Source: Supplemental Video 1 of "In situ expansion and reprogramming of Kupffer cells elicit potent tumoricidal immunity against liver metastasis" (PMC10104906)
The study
The authors image the liver of living, anaesthetised mice by spinning-disk confocal intravital microscopy. They test whether bacteria injected into the blood can be used to deliver plasmid DNA to Kupffer cells, the resident macrophages of the liver.

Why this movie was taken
It belongs to the first experiments, in which different doses of E. coli TOP10, a nonpathogenic laboratory strain, are injected intravenously and followed in the liver. Green: TOP10 bacteria expressing superfolder GFP. Red: Kupffer cells labelled for F4/80. Where the two colours overlap the image looks yellow. One field is shown at a time. A text card opens the file and gives a dose of 1x10e7; the study used 10^7, 10^8 and 10^9 CFU, so further cards and doses probably follow, but this is not certain. The printed clock reads hour:minute:second and may restart with each part; the last frame reads 0:32:37. Scale bar 50 µm.

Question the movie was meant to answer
Where in the liver are the green bacteria over time after injection, how do they relate to the red cells, and does this differ with dose?

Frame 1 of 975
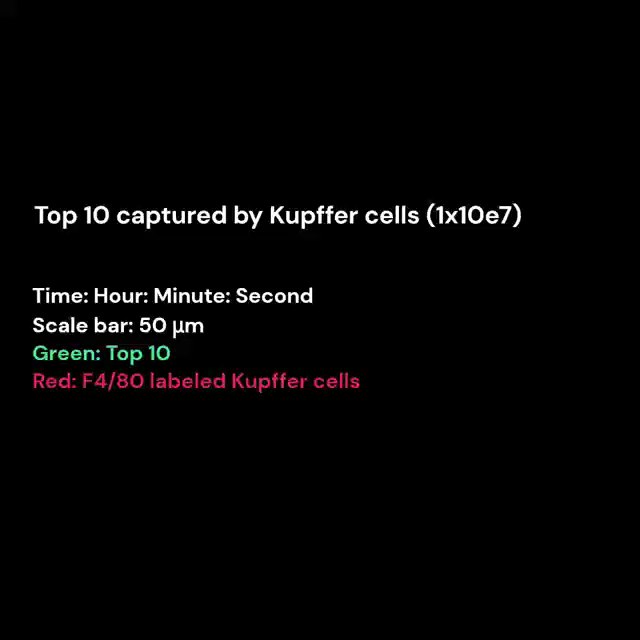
Kupffer cells are the macrophages that live inside the liver's sinusoids, the narrow, slow-flowing capillaries between plates of hepatocytes. Anchored to the vessel wall and reaching into the lumen, they are placed to filter blood arriving from the gut and the general circulation. In earlier mouse work, they capture many blood-borne bacteria under flow. Their receptor CRIg binds complement C3 on the bacterial surface and, on Gram-positive bacteria, lipoteichoic acid directly; capture of Gram-negative bacteria such as E. coli depends more on C3 coating, through receptors not fully defined (PMC13722319). Captured bacteria are then engulfed and killed in acidifying phagosomes.

Here the prey is E. coli TOP10, a harmless laboratory strain carrying superfolder GFP, while F4/80 labelling marks the macrophages. The experiment asks whether the bacteria stop on these cells, how fast, and whether a larger dose outruns their capacity. Signal overlap will show association, but alone cannot separate surface binding from ingestion, and superfolder GFP may stay bright for a time after a bacterium dies.

No tissue is visible yet: this card only announces the 10^7 dose, the lowest in the study. Its title claims capture, which the coming frames must show. At this dose I would expect macrophages to outmatch the bacteria, leaving few free in the sinusoids.

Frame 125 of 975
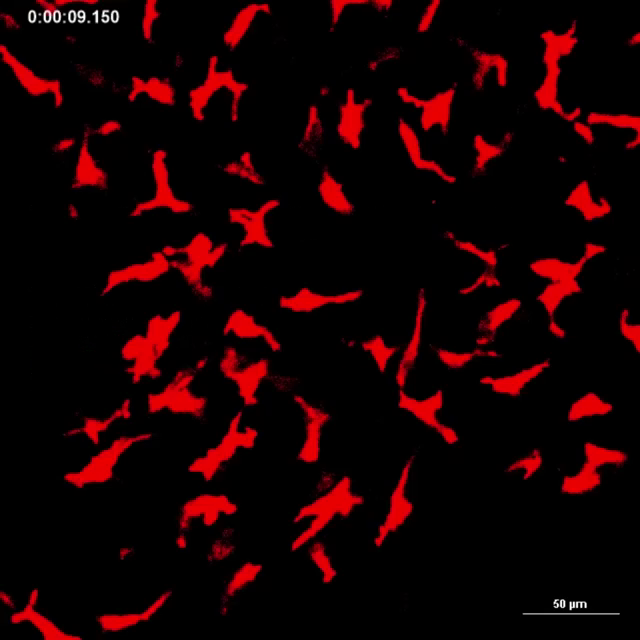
The Kupffer cells are in place but have caught nothing visible yet: nine seconds into the clock, no sfGFP bacterium appears either on a macrophage or between them. Around fifty F4/80-positive cells or cell portions populate a field roughly 330 µm wide, many only a few tens of micrometres from the next. Their elongated and branched bodies probably follow the unlabelled sinusoids and fork where these join, so blood crossing this tissue is likely to pass close to several macrophages. The dark spaces hold hepatocytes as well as vessel lumens.

The bacteria may not have reached the liver yet, since the clock's start relative to injection is not stated, or the few in flow may move too fast to register. Either way, this is a useful baseline: the macrophages show no detectable autofluorescence in the sfGFP channel at these display settings, so bright spots appearing on them later can more safely be read as bacteria.

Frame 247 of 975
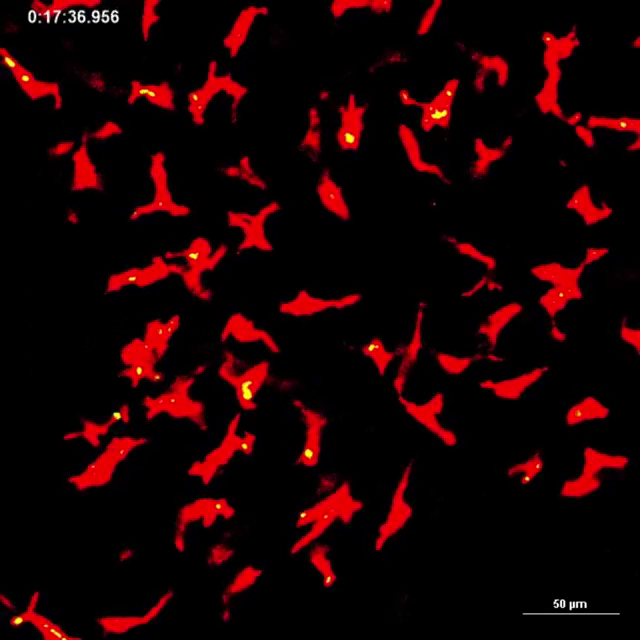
The Kupffer cells have now cleared nearly all visible bacteria from the sinusoids, in one short burst. They were still bare at 2:42, the first spots stop at 2:52, and by 4:27 the visible load has nearly reached its plateau, so most capture takes under two minutes and the bacteria probably reached the liver in that window. A few bacteria pause off the macrophages: one sits beside a macrophage tip from 3:23 to 5:51, probably loosely held on the vessel wall, and is gone by 6:11, either caught or swept on. After that the bacteria stay on largely the same cells, with few additions, and the macrophage bodies hold their positions: stationary cells trapping prey from flow rather than chasing it.

About half the macrophages show no clear sfGFP at 17:36, so uptake probably slowed because circulating bacteria ran out, not because the cells were saturated. The uneven load may reflect which sinusoids carried most bacteria.

In one central macrophage, spots near its tip gather into a compact cluster about 10 µm long, and some spots first at cell edges later lie within the F4/80 outline. Both suggest engulfment, though overlap alone cannot prove it. Persistent sfGFP does not show that the bacteria are alive.

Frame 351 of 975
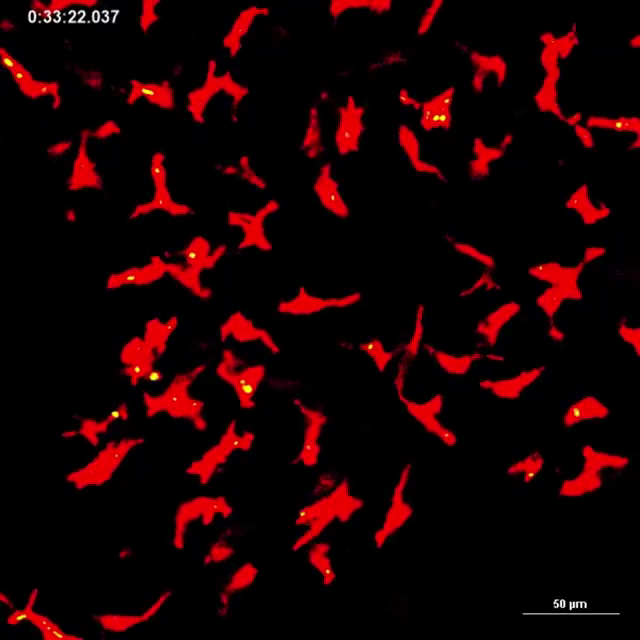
The Kupffer cells have moved from capturing to processing: few new bacteria arrive, and in some cells the sfGFP already held is fading, so that the sfGFP area on macrophages falls by about a quarter. In a macrophage of the upper centre, a bright cluster dwindles to a faint spot over about fifteen minutes. Another, below the central macrophage, keeps its bright spot until about 28 minutes, then loses most of it by 33. Other spots of similar brightness hold or even brighten, which argues against general photobleaching. Acidification and proteolysis in phagosomes probably explain the fading, but cargo moving out of the focal plane could look the same.

The central macrophage's irregular cluster tightens into a rounder body with a smaller spot beside it, as expected if phagosomes are fusing or being packed together. A weak spot at the edge of a macrophage nearby brightens instead, perhaps through late capture or a shift into focus.

One free, elongated sfGFP object appears at 20:32 and is gone eleven seconds later, so a rare bacterium is probably still circulating.

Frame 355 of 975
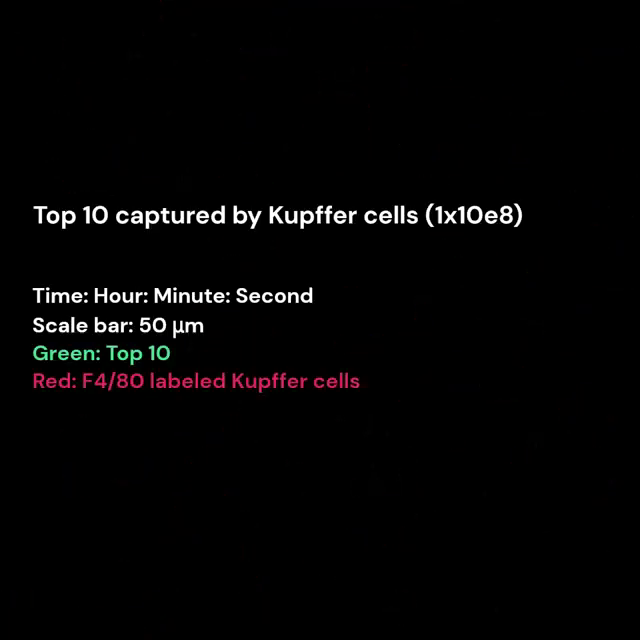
The 10^7 part has ended and no tissue is visible: the new card announces 10^8 bacteria, probably in another mouse, so differences between the parts may not be due to dose alone.

The low dose left the Kupffer cells with capacity to spare. At 33 minutes, nearly all visible sfGFP sat on macrophages, usually as one or a few spots per cell, while a number of cells showed none. A mouse liver probably holds Kupffer cells in the order of 10^7, so 10^7 bacteria would supply roughly one per cell, and 10^8 nearer ten.

This gives a test of the earlier idea that uptake slowed for lack of bacteria. If supply was the limit, more macrophages should now become loaded, each with more bacteria, and the sinusoids should still clear within minutes. If binding sites or engulfment become limiting, free bacteria should linger between the cells. The card's word "captured" again does not settle which.

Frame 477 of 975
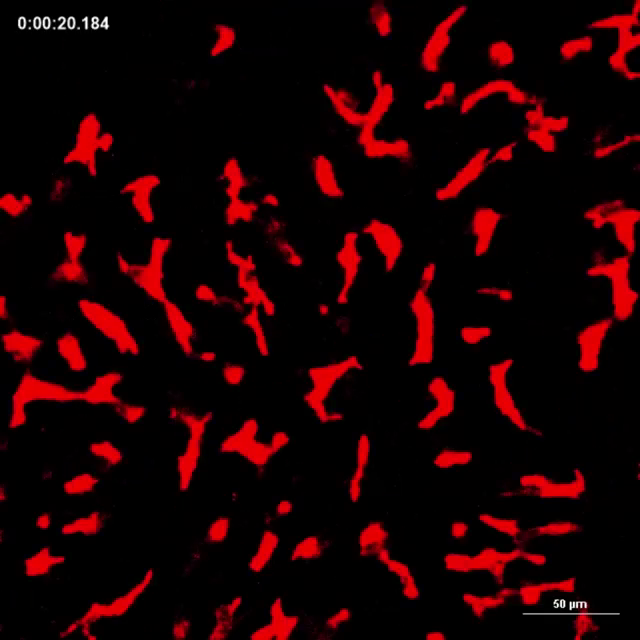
The Kupffer cells of a new field are still unloaded: 20 seconds into a restarted clock, no sfGFP bacterium is visible on them or in the spaces between. The absence of leftover sfGFP fits a mouse that received no earlier dose, though it cannot prove this, and again gives a clean baseline. As before, the bacteria may not have arrived yet, or may be passing too fast to register.

These macrophages are at least as dense as in the first field, with roughly sixty or more F4/80-positive cells or cell portions across a similar area. Loading should therefore be compared per cell. Their long, often branched bodies again suggest cells stretched along sinusoids. One corner holds few macrophages, perhaps because Kupffer cells are known to be sparser near central veins, or because the tissue there lies out of focus. The test of whether supply limited uptake at 10^7 has not yet begun.

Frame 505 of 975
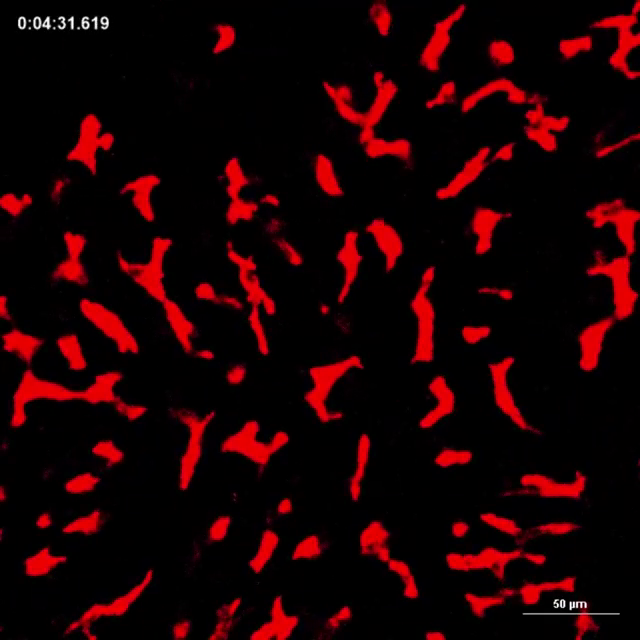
The Kupffer cells are still waiting for prey: through 4:31 no sfGFP bacterium appears on any macrophage or in the sinusoids between them. In the 10^7 part, the cells took on their visible load in under three minutes, so over four minutes without a single stop at ten times the dose is hard to explain if bacteria were already circulating. Most likely they had not been injected yet, or had not reached the liver. This weakens the earlier alternative that bacteria were passing too fast to register, since some should have stuck by now. It also means the clock probably does not start at injection, so speed at the two doses should be compared from the first visible bacteria.

Meanwhile the macrophages keep their places and overall shapes, with only slight differences in faint processes that focus could explain. That is the sessile behaviour expected of cells anchored in sinusoids, and it lengthens the clean baseline.

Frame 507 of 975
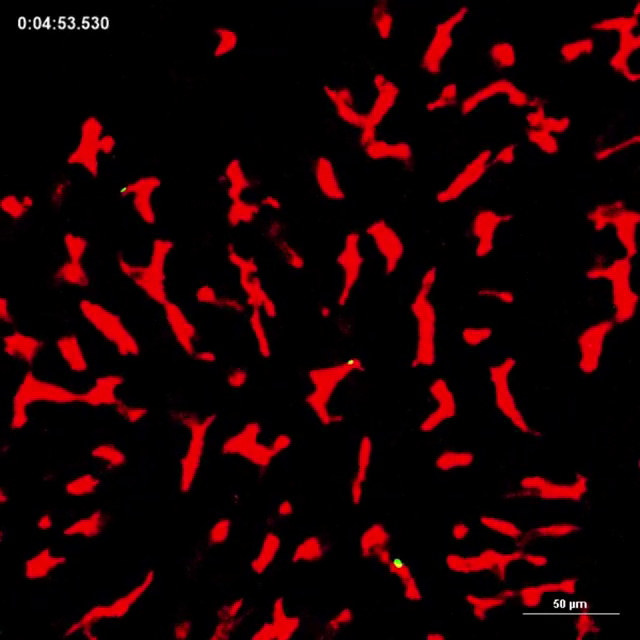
The first bacteria of the 10^8 dose have reached this part of the liver, and the Kupffer cells appear to be catching them at once. Three sfGFP spots appear within 22 seconds, all on or touching macrophages and none alone between the cells. This supports the reading that the bacteria had simply not arrived before, and sets the starting point for capture at this dose between 4:31 and 4:53.

The contacts are at cell margins: one at the tip of a thin process, one near the end of the central macrophage's long arm, and one on the narrow part of a lower cell. Such processes probably reach into the sinusoidal flow and meet bacteria first, though three events are too few to show a preference. The smaller spots are about the size of a single E. coli; the lower one, roughly 4 µm across, may hold more than one.

So early, surface binding is likelier than completed engulfment, and one time point cannot show that the bacteria are firmly held.

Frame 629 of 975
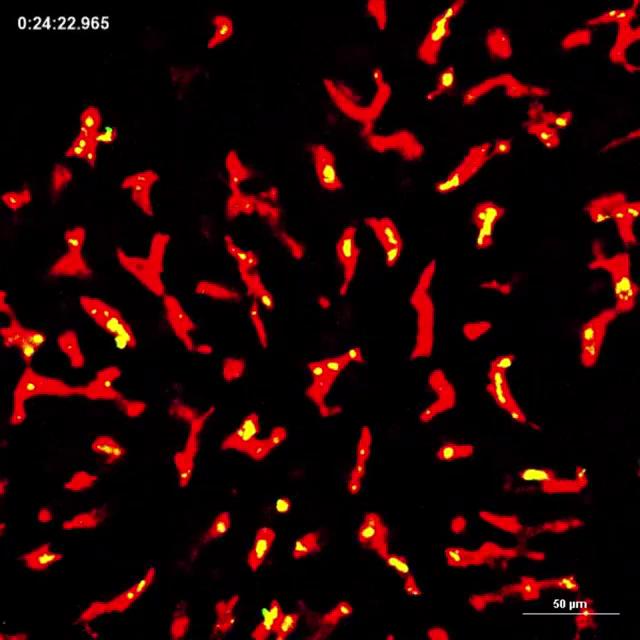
The Kupffer cells have absorbed the larger dose in another short burst and are now packing it away. Most of the visible load is on them by 7:51, within about three minutes of the first contacts, and far more cells carry sfGFP than at 10^7, about two thirds to three quarters against under half, many with several spots or large clusters. During the burst a few single bacteria lie between the cells; only isolated ones appear afterwards, as at 11:27 and 14:42. This supports supply as the limit at the lower dose, with no sign yet of saturation. Roughly a quarter to a third of the macrophages still show no clear sfGFP, some beside heavily loaded ones, so local blood flow or differences in binding capacity probably shape the share each receives.

The central macrophage still holds a spot at its arm tip, suggesting firm capture. Elsewhere, spots at cell margins at 7:51 shift inside the F4/80 outline: one cell of the central pair forms a compact oval body by 11:27, and its neighbour's edge spots line up inside. Engulfment and phagosome clustering or fusion would explain this. Most clusters remain bright, so extensive loss of sfGFP is not yet evident.

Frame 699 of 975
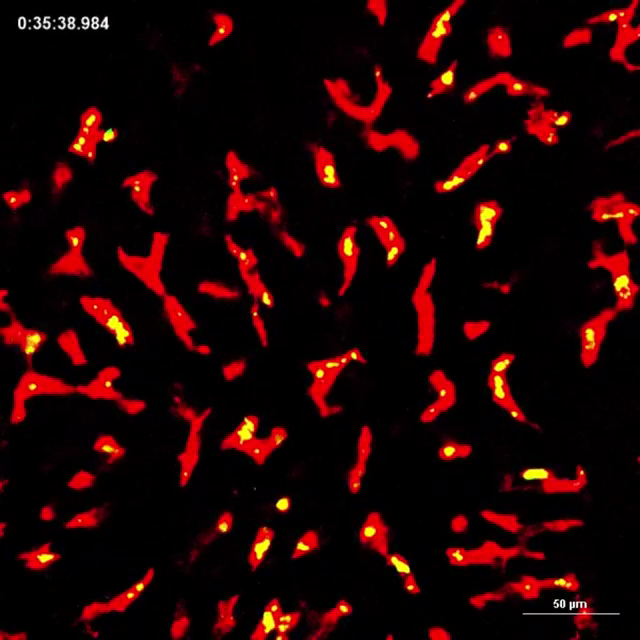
The Kupffer cells have finished most of their capture and are slowly rearranging what they hold. The same macrophages carry nearly the same loads after eleven minutes, and no bacteria accumulate between them. Prey has not run out entirely: a streak of sfGFP about 15 µm long lies beside an upper macrophage at 25:32 and is gone by 25:55, probably a string of bacteria or a single bacterium drifting through. Several neighbours of heavily loaded cells stay empty, so the visible cargo is not being shared out.

Packing continues cell by cell. The sfGFP material projecting beside the branched macrophage near the upper left stays irregular for most of the interval, then is a compact spot by 35:38. A large cluster in an elongated macrophage on the left barely changes, so packing is not uniform. The central macrophage's cargo is now a row of spots along its arm, so not everything merges. A weak spot in a curved upper macrophage appears around 27 minutes and brightens to the end, perhaps a late catch or a shift in focus.

About 31 minutes after first contact, most clusters remain bright, with only local dimming. At 10^7 some cells had lost most signal by a similar time; larger loads may take longer to degrade, or display saturation may hide partial loss.

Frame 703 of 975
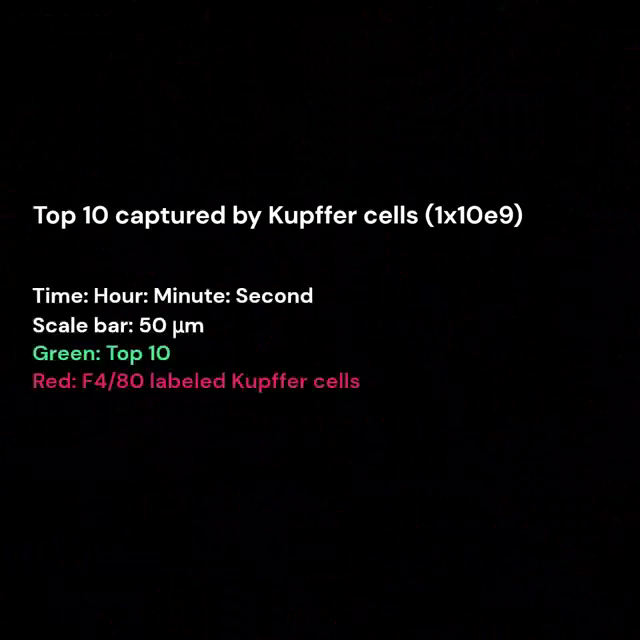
The 10^8 part ends with the Kupffer cells still holding their catch: at 35:38 most carry sfGFP, often as several spots or large clusters, and almost none lies clear of a macrophage. Tenfold more bacteria therefore gave more loaded cells and heavier loads without visible overflow, but roughly three in ten cells showed no clear sfGFP, so capacity was probably not exhausted.

No tissue is visible now; the card announces 10^9 bacteria, probably in another mouse. By the earlier rough estimate, that is around a hundred bacteria per Kupffer cell, enough to strain receptors, complement opsonisation or engulfment. If capture saturates, free bacteria should linger in the sinusoids or settle away from F4/80-positive cells, perhaps on endothelium or neutrophils, which are unlabelled here. If it does not, the remaining empty cells should fill and the sinusoids clear within minutes again. Cells that stay empty even at this dose would point to poor local flow or weak binding rather than scarce prey.

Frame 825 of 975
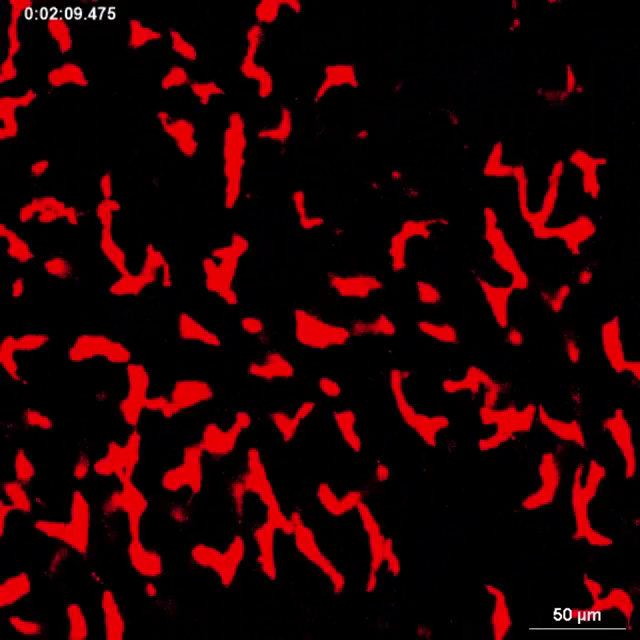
The Kupffer cells of the third field are still unloaded: at 2:09 no sfGFP bacterium is visible on any macrophage or in the spaces between them. At a hundred times the lowest dose, circulating bacteria should already have left some spots, so they have probably not been injected yet or not reached the liver, as in the earlier baselines. The clean start also fits a mouse that received no earlier dose.

About seventy F4/80-positive cells or cell portions occupy an area of similar size, so the capturing population is at least as dense as before, and any overflow would be hard to blame on scarce macrophages. Many are elongated, forked or joined end to end, as expected of cells lining branching sinusoids. Two patches hold few of them, perhaps near central veins or out of focus. If capture saturates, free bacteria may be easiest to recognise there, where no macrophage overlaps them.

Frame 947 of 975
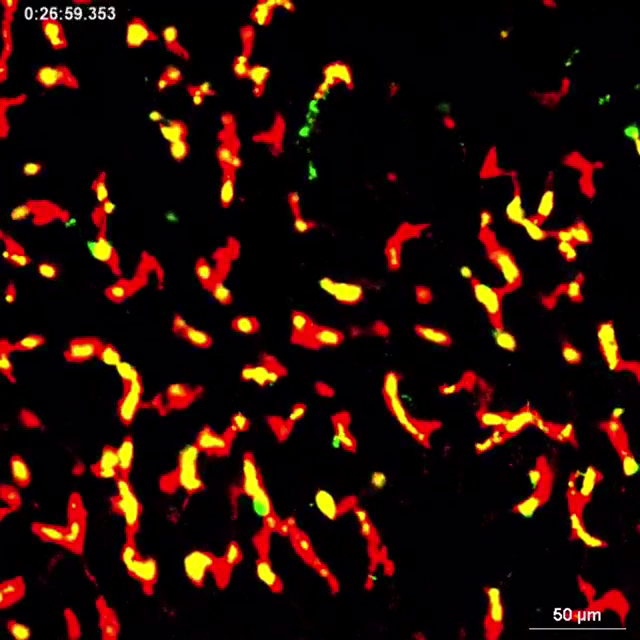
The Kupffer cells have taken a far heavier load, again within about three minutes, but at 10^9 capture no longer leaves the sinusoids clean. First contacts fall between 2:23 and 2:51, and by 5:21 most macrophages carry sfGFP, often along much of their length. Overflow follows loading: until 4:06 only scattered small bacteria lie off the macrophages, then patches, strings and ropes up to about 50 µm long appear, peaking around 6:56 at nearly a fifth of the visible sfGFP area. One rope fills a channel at 5:36, is missing at 6:01, and similar ones fill it at 6:26 and 8:18. These are probably clumps or trains of bacteria moving through sinusoids: too long for a single neutrophil, though cells carrying bacteria could contribute. Most of this is gone by 18:17, swept on or taken up.

A beaded string between an upper loaded macrophage and the next one below stays in place from 5:21 to 26:59, so these bacteria are probably stuck to endothelium or a weakly labelled process. By 6:26 trails also extend from both ends of a lower macrophage; they last until about 13:17, then only a compact deposit remains, through uptake or because the loose part washed away.

Roughly one macrophage in eight shows no clear sfGFP despite this supply, pointing to local flow or binding differences, so overflow does not prove saturation of every cell. Within macrophages, ragged margins become rounder deposits rimmed by F4/80, consistent with engulfment and phagosome packing. Most loads stay bright, so degradation is not yet obvious.

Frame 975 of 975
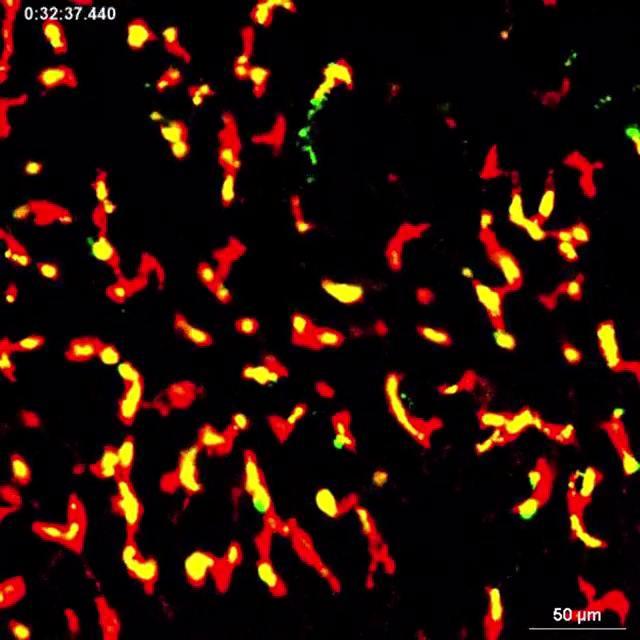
The Kupffer cells have largely stopped capturing and are holding or slowly processing their loads, with degradation perhaps becoming visible in the lightly loaded ones. sfGFP weakens in the macrophage between the long left-hand chain and the centre, and in a lower forked cell whose row of spots fades, while heavily loaded neighbours stay bright. Those neighbours are saturated on this display, so they could hide a modest loss and are only weak evidence against bleaching; focus shifts could also mislead.

Overflow is still being removed piecemeal: a free object that has kept nearly the same place since the start of this interval disappears between 28:39 and 29:08, and a spot beside a left-hand macrophage gives way to one inside its tip, perhaps through uptake. The beaded string changes shape but stays in place, supporting adhesion over flow. By 32:37 only about 3% of the visible sfGFP area lies off the macrophages.

Across the three fields, bacteria collected mainly on Kupffer cells within minutes, and loads grew with dose. Only 10^9 left conspicuous bacteria outside them after half an hour, suggesting local capture limits, though roughly one macrophage in eight remained nearly empty. One field per dose cannot establish a threshold, and sfGFP cannot show whether plasmid DNA was delivered.

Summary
Kupffer cells work as a fixed filter in the liver sinusoids, trapping bacteria from passing blood while staying in place. In each field they began with no visible sfGFP bacteria and loaded in one short burst: between 2:42 and about 4:27 at 10^7, between 4:31 and about 7:51 at 10^8, and between 2:23 and about 5:21 at 10^9. Clock zero is probably not injection, so onset times cannot be compared.

At 10^7 under half of the macrophages showed sfGFP, mostly as one or a few spots, so bacteria, not capacity, were probably limiting. At 10^8 about 70% did, often with several spots or clusters. At 10^9 about 85% did, most of them heavily loaded, and overflow appeared after they had filled: strings and ropes of bacteria off the macrophages peaked near 7 minutes at almost a fifth of the visible sfGFP area, then fell to about 3%.

Over the next half hour, edge spots moved inside F4/80 outlines and irregular clusters became compact, suggesting engulfment and phagosome packing. Some light loads faded, probably through degradation, while most heavy loads stayed bright to 32:37 at 10^9.

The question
The movie answers this partly. Location is clear: within about three minutes of first appearing, most visible bacteria are on Kupffer cells, and they remain there for about half an hour (frames 247, 351, 507, 629, 699, 947, 975). Load per cell and the share of loaded cells rise with dose. Almost no bacteria lie elsewhere at the end of the 10^7 and 10^8 parts (frames 351, 699), whereas 10^9 gives a wave of bacteria off F4/80-positive cells, mostly gone by 18 minutes, and leaves patches and strings (frames 841, 849, 947, 975).

One field per dose, probably from different mice, cannot set a saturation threshold. Overlap cannot separate binding from ingestion, and sfGFP shows neither bacterial survival nor plasmid delivery.

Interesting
Neighbouring Kupffer cells load very unequally, and roughly one in eight stays nearly empty even at 10^9. Local flow, position in the lobule or receptor level could explain this. The unevenness is clear; the cause is unknown. Label perfused vessels, map zonation, and stain for CRIg or repeat in CRIg-deficient or C3-deficient mice.

At 10^9, ropes up to about 50 µm long pass through some sinusoids after the macrophages have loaded, and a beaded string between two macrophages stays in place from 5:21 to 32:37. They may be bacterial clumps, bacteria with platelets, or bacteria stuck to endothelium, neutrophil traps or a weakly labelled process. Their timing and the string's persistence are clear; their nature is a guess. Label CD31, CD41, Ly6G and extracellular DNA, and add DNase.

sfGFP fades in some lightly loaded cells while most heavy loads stay bright. Digestion may slow as cargo grows, with low confidence because heavy loads are saturated on the display and focus may shift. Use z-stacks, unsaturated imaging, a pH-sensitive reporter and viable counts from sorted Kupffer cells.

